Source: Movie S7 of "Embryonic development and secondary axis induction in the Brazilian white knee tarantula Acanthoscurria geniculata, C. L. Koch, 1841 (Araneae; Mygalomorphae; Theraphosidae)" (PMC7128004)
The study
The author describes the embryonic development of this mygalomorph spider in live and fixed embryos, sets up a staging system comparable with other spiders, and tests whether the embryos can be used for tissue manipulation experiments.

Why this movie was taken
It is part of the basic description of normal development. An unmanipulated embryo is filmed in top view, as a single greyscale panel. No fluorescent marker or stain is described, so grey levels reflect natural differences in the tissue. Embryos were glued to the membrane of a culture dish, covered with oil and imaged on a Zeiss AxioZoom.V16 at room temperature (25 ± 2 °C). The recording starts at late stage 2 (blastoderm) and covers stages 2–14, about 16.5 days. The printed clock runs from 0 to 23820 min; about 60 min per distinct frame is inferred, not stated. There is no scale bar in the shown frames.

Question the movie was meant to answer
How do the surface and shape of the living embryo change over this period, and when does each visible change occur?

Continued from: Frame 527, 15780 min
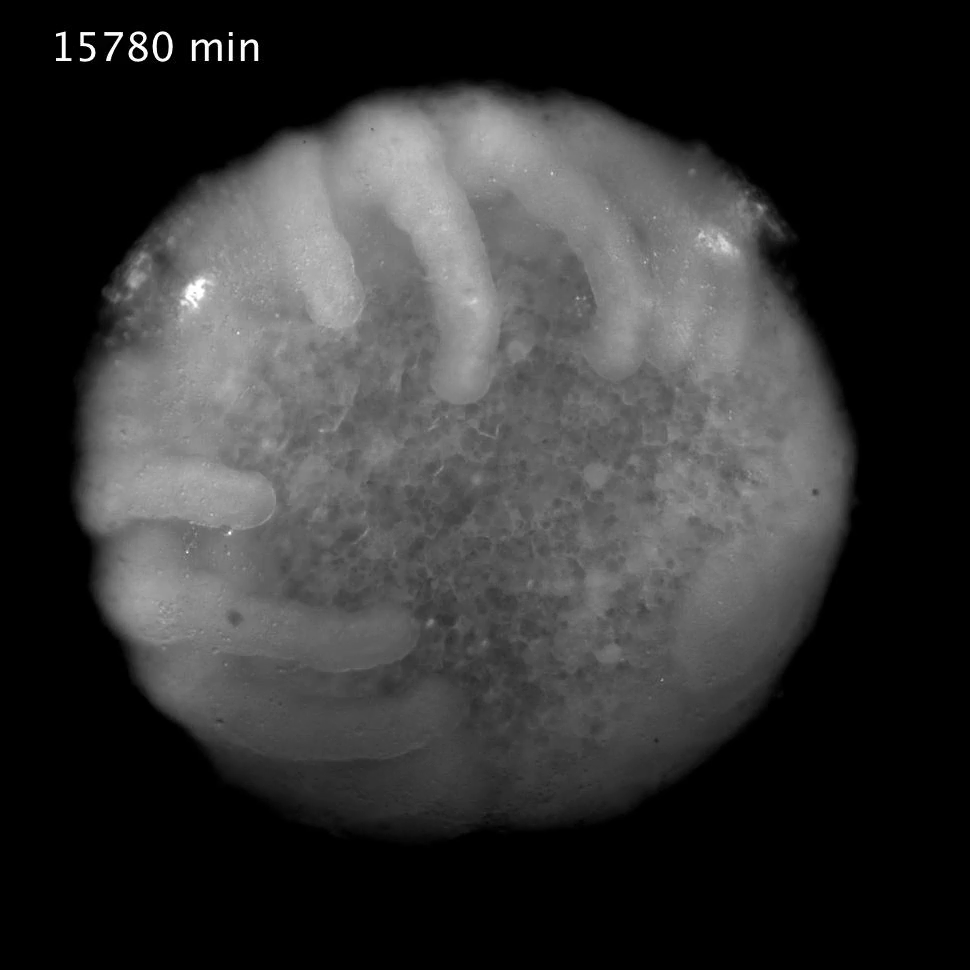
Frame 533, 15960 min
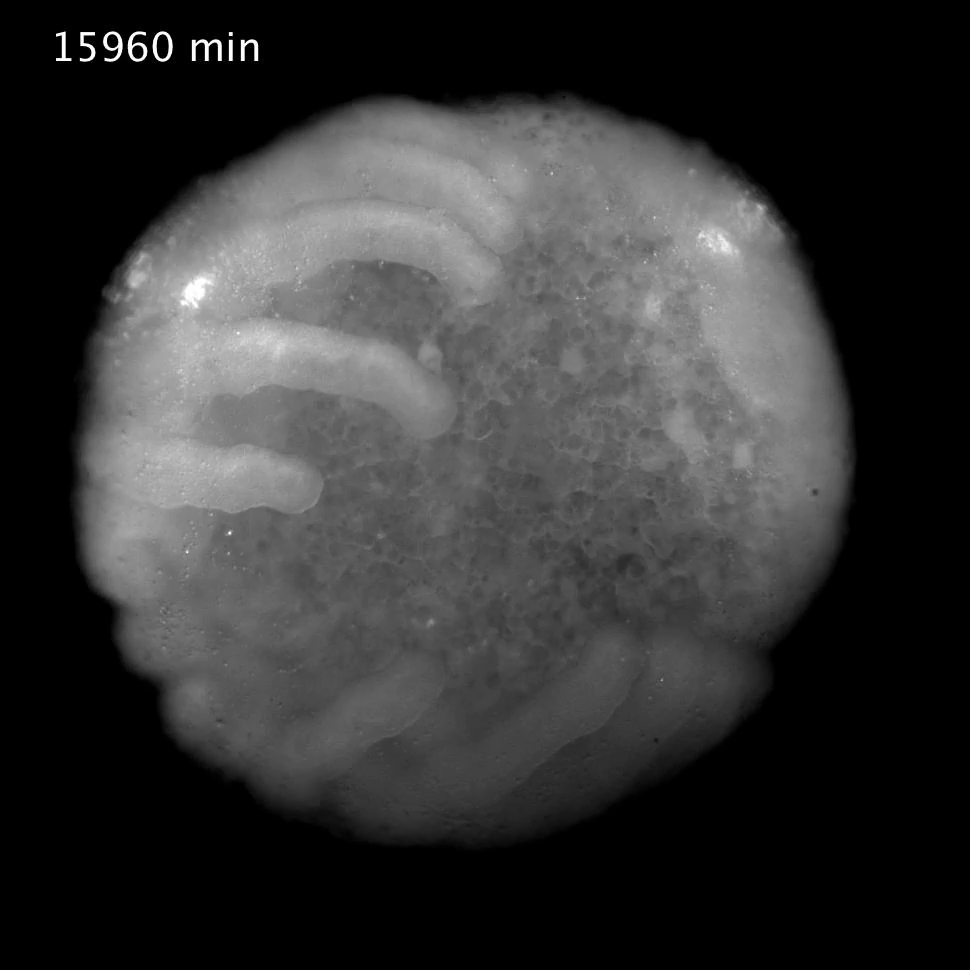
The embryo turns as one body within its membranes, so this interval shows reorientation more than new morphogenesis. Both leg rows, the pale yolk globules and the smooth tissue at the end opposite the shortest appendage pair all swing the same way round, while the membrane specks stay fixed. The turn is slight until 15840 min, then carries the legs through roughly 30–50° by 15960 min. Unequal apparent turning suggests some rolling too. Tip spacing across the body axis changes little, so I would not count this as further inversion.

Free fluid beneath the membranes probably lets the embryo slide. Shifting tissue may have unbalanced it, or contraction could have driven the turn; no twitching is visible.

The first leg of the better-seen row now shows wavy sides and a faint tip waist again. Their loss at 15780 min may therefore have reflected viewing angle; early subdivision or a wrinkled cuticle remains possible.

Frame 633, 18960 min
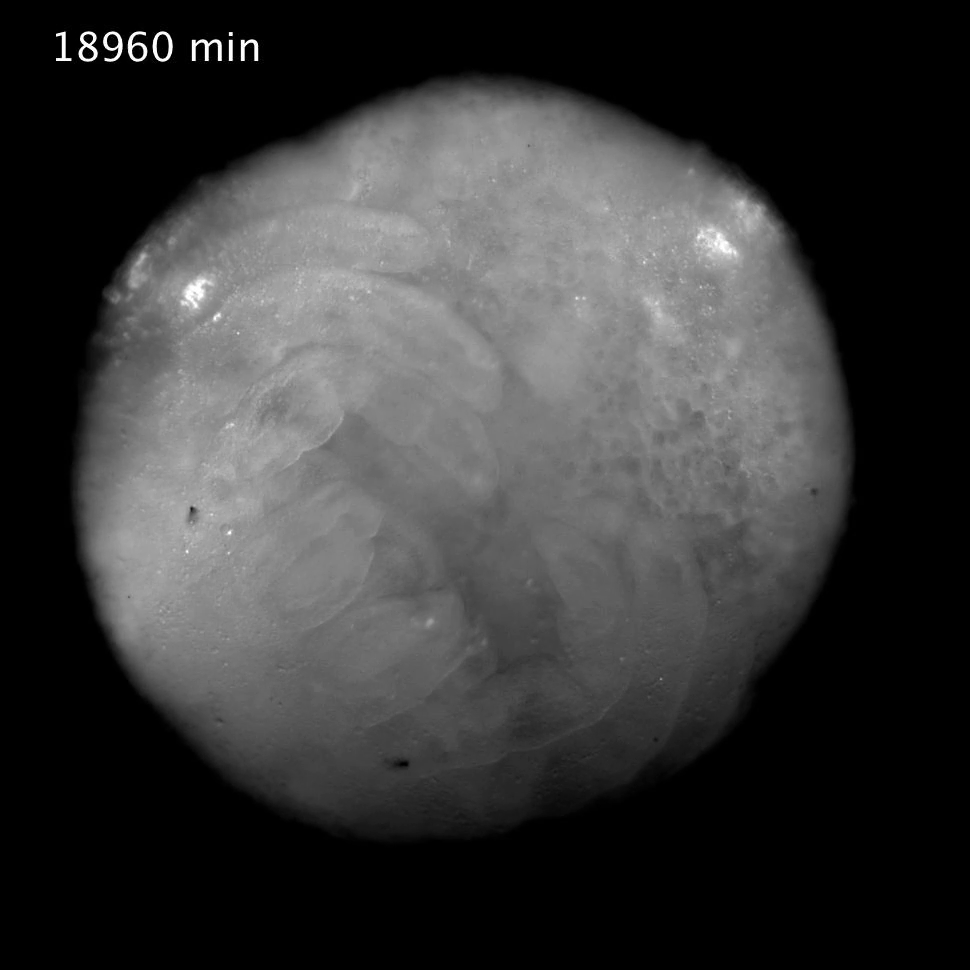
The embryo reveals its head and is probably beginning ventral closure, in which the separated body halves come back together over the yolk. It keeps turning until about 16920 min, then brings its anterior end into view. From about 17460 min two broad, pointed lobes emerge side by side beyond the shortest appendages, probably the chelicerae. This strengthens the reading of that pair as pedipalps and that end as anterior.

The leg rows then curve toward each other, and the exposed yolk between them shrinks to a smooth, narrow gap by 18960 min. Limb growth and rolling contribute, so body-wall fusion is not proven. The pedipalp bends sharply by 18480 min, leaving a rounded proximal bulge, either a knee or a basal lobe.

Paired dark points appear by about 18000 min and darken, one on each side of the chelicerae. They shift while the membrane specks stay fixed, so they probably belong to the embryo: their placement fits sclerotising egg teeth, which other spiders carry at the pedipalp bases.

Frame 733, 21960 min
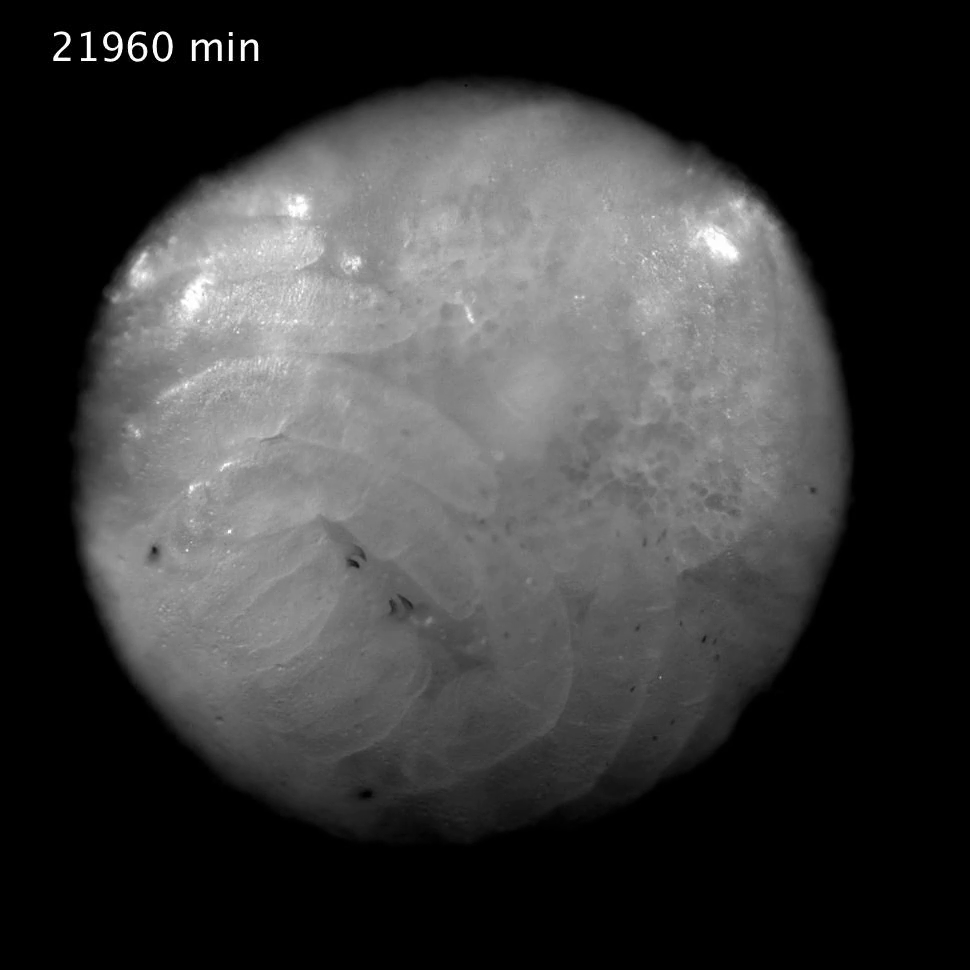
The embryo is now hardening its first cuticular tools while its leg rows close over the yolk. Dark hooks become recognisable by about 21120 min in the cleft beside the chelicerae and sharpen into crisp, curved points by 21840 min. They form two pairs, one at the gap-facing edge of each chelicera, and both pairs darken in step. In another top-view recording of this species, the same paired hooks lie at a chelicera's tip and pigment well after the egg teeth. They are therefore most likely the cheliceral pincer-like points described there as a "false pincer", rather than tarsal claws on folded limbs. Smaller dark points across the opposite leg row may be bristles or claws. Epidermal cells have probably secreted this cuticle, which is now being tanned.

Legs from the two rows meet or overlap, reducing the exposed ventral gap to small remnants, as expected of continuing closure, though limb growth contributes. Leg surfaces turn granular from about 20460 min, perhaps wrinkling cuticle. Both presumed egg teeth shift together toward the egg's edge while membrane specks stay fixed, and another leg comes into view, so the embryo also rolls.

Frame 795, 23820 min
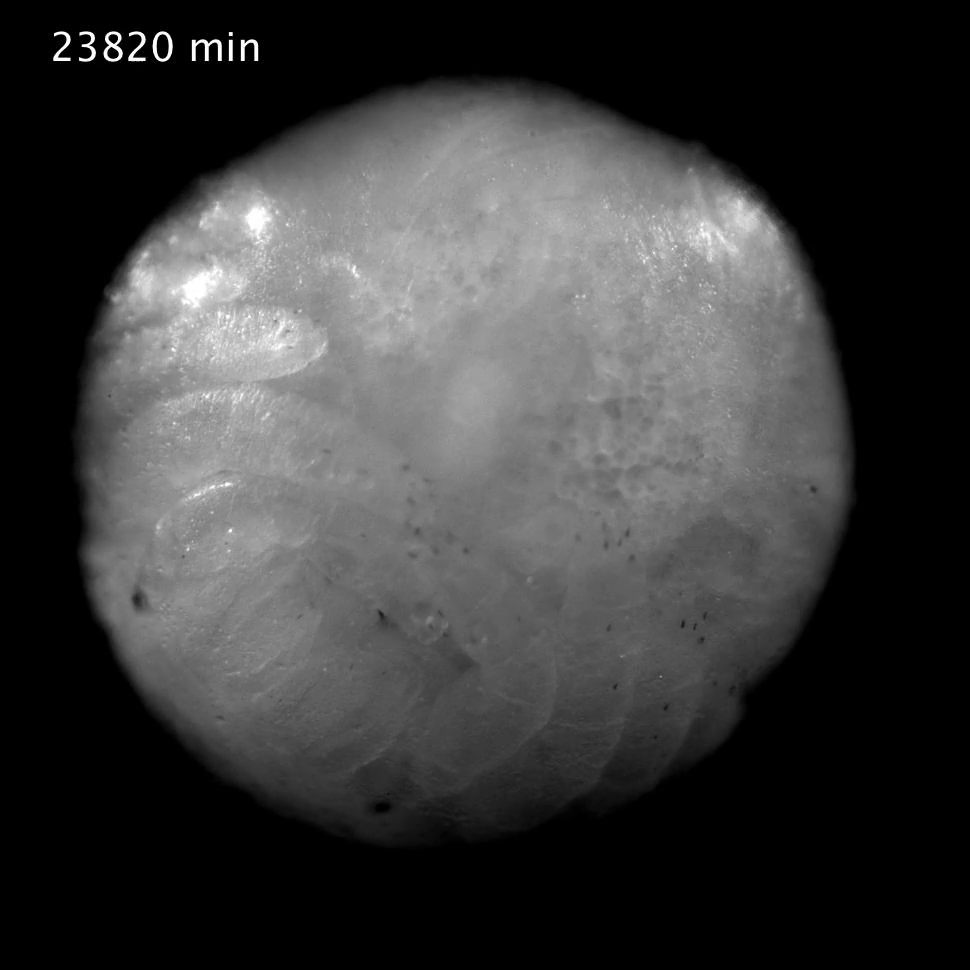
The embryo is probably finishing its cuticle, while still enclosed in its membranes and not hatched. Dark points appear on a leg tip farther along the better-seen row by about 22440 min and strengthen by 22920 min. Others gather near the inner ends of neighbouring legs from about 22080–22200 min and become more numerous afterwards, while those on the opposite row also increase until about 23280 min. Their repetition on several limbs supports sclerotising bristles or claws, secreted and then tanned by the epidermis. Rolling or better focus could also uncover some of them.

The whole embryo continues to roll. Legs, presumed egg teeth and the pale yolk patch shift while membrane specks stay fixed, mainly before 22260 min and again after 23160 min. The leg bearing new points therefore looks shorter mostly through foreshortening, perhaps with some folding. The paired cheliceral hooks largely disappear into the cleft by 23520 min, so they are probably covered as neighbouring appendages close over them rather than lost.

Fine parallel creases appear over the yolk-rich surface by 23520 min, perhaps in loosening embryonic cuticle or the membrane. A small ventral gap persists, so complete closure is not shown.

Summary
The embryo builds a spider from a layer of yolk-filled cells around its yolk store. At 0 min it has no visible axis. Its blastoderm cells divide into smaller, regular polygons (120–1800 min); from about 1900 min pale tissue spreads, and after 3420 min it gathers into a central field, probably blastoderm cells converging into a germ disc (4740 min). A compact thickening appears at about 5520 min and travels to the visible edge by 6660 min, like the cumulus that sets dorsal in *Parasteatoda*. Yolk is briefly exposed behind it (6960–7320 min), probably as the disc opens. Paired segmental blocks emerge from about 9120 min and grow limbs by 12060 min. Their bases then separate over ventral yolk, as expected of inversion (12060–15780 min). Chelicerae appear from 17460 min, while the leg rows approach each other, probably during ventral closure. The epidermis apparently hardens egg teeth from about 18000 min, then paired cheliceral hooks from 21120 min and leg bristles or claws. The embryo has not hatched at 23820 min.

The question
Partly answered. The movie clearly shows and times the change from a uniform surface (0 min) to a condensed field (4740 min), a travelling thickening (5520–6660 min), paired segmental blocks (9120–10020 min), long legs over bare yolk (14160 min) and converging leg rows with dark cuticular points (18960–23820 min). Naming these as germ disc, cumulus, inversion and ventral closure rests on comparison with other spiders. Disc opening and early germ-band formation are least clear: at 8640 min the surface is mottled, without readable segments. One view, unresolved cells in the pale field and a turning embryo leave onset times approximate, and completed closure is not shown.

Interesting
1. Blastoderm cells divide in local waves, not all at once: one patch of polygons splits cell by cell over about 3 h (1620–1800 min) while neighbouring patches stay whole. Division is clear, what times it is not. A wave could follow a spreading signal or cells that share a recent lineage. Labelled nuclei, with lineages tracked through two rounds, would separate these.

2. Pale arms and outlying clumps join the central field (4320–5340 min). Cells may reach the germ disc in streams rather than by uniform contraction. I am fairly confident of inward movement, less so that each clump keeps its cells together. Tracking labelled nuclei, or marking one clump and following its fate, would test this.

3. The embryo turns inside its membranes, abruptly at 15840–15960 min, while membrane specks stay fixed. Shifting yolk and tissue could unbalance it, or muscle could contract. Rotation is nearly certain, its cause unknown. Tilting the dish, filming at second-scale intervals and reversibly blocking muscle activity would separate these.

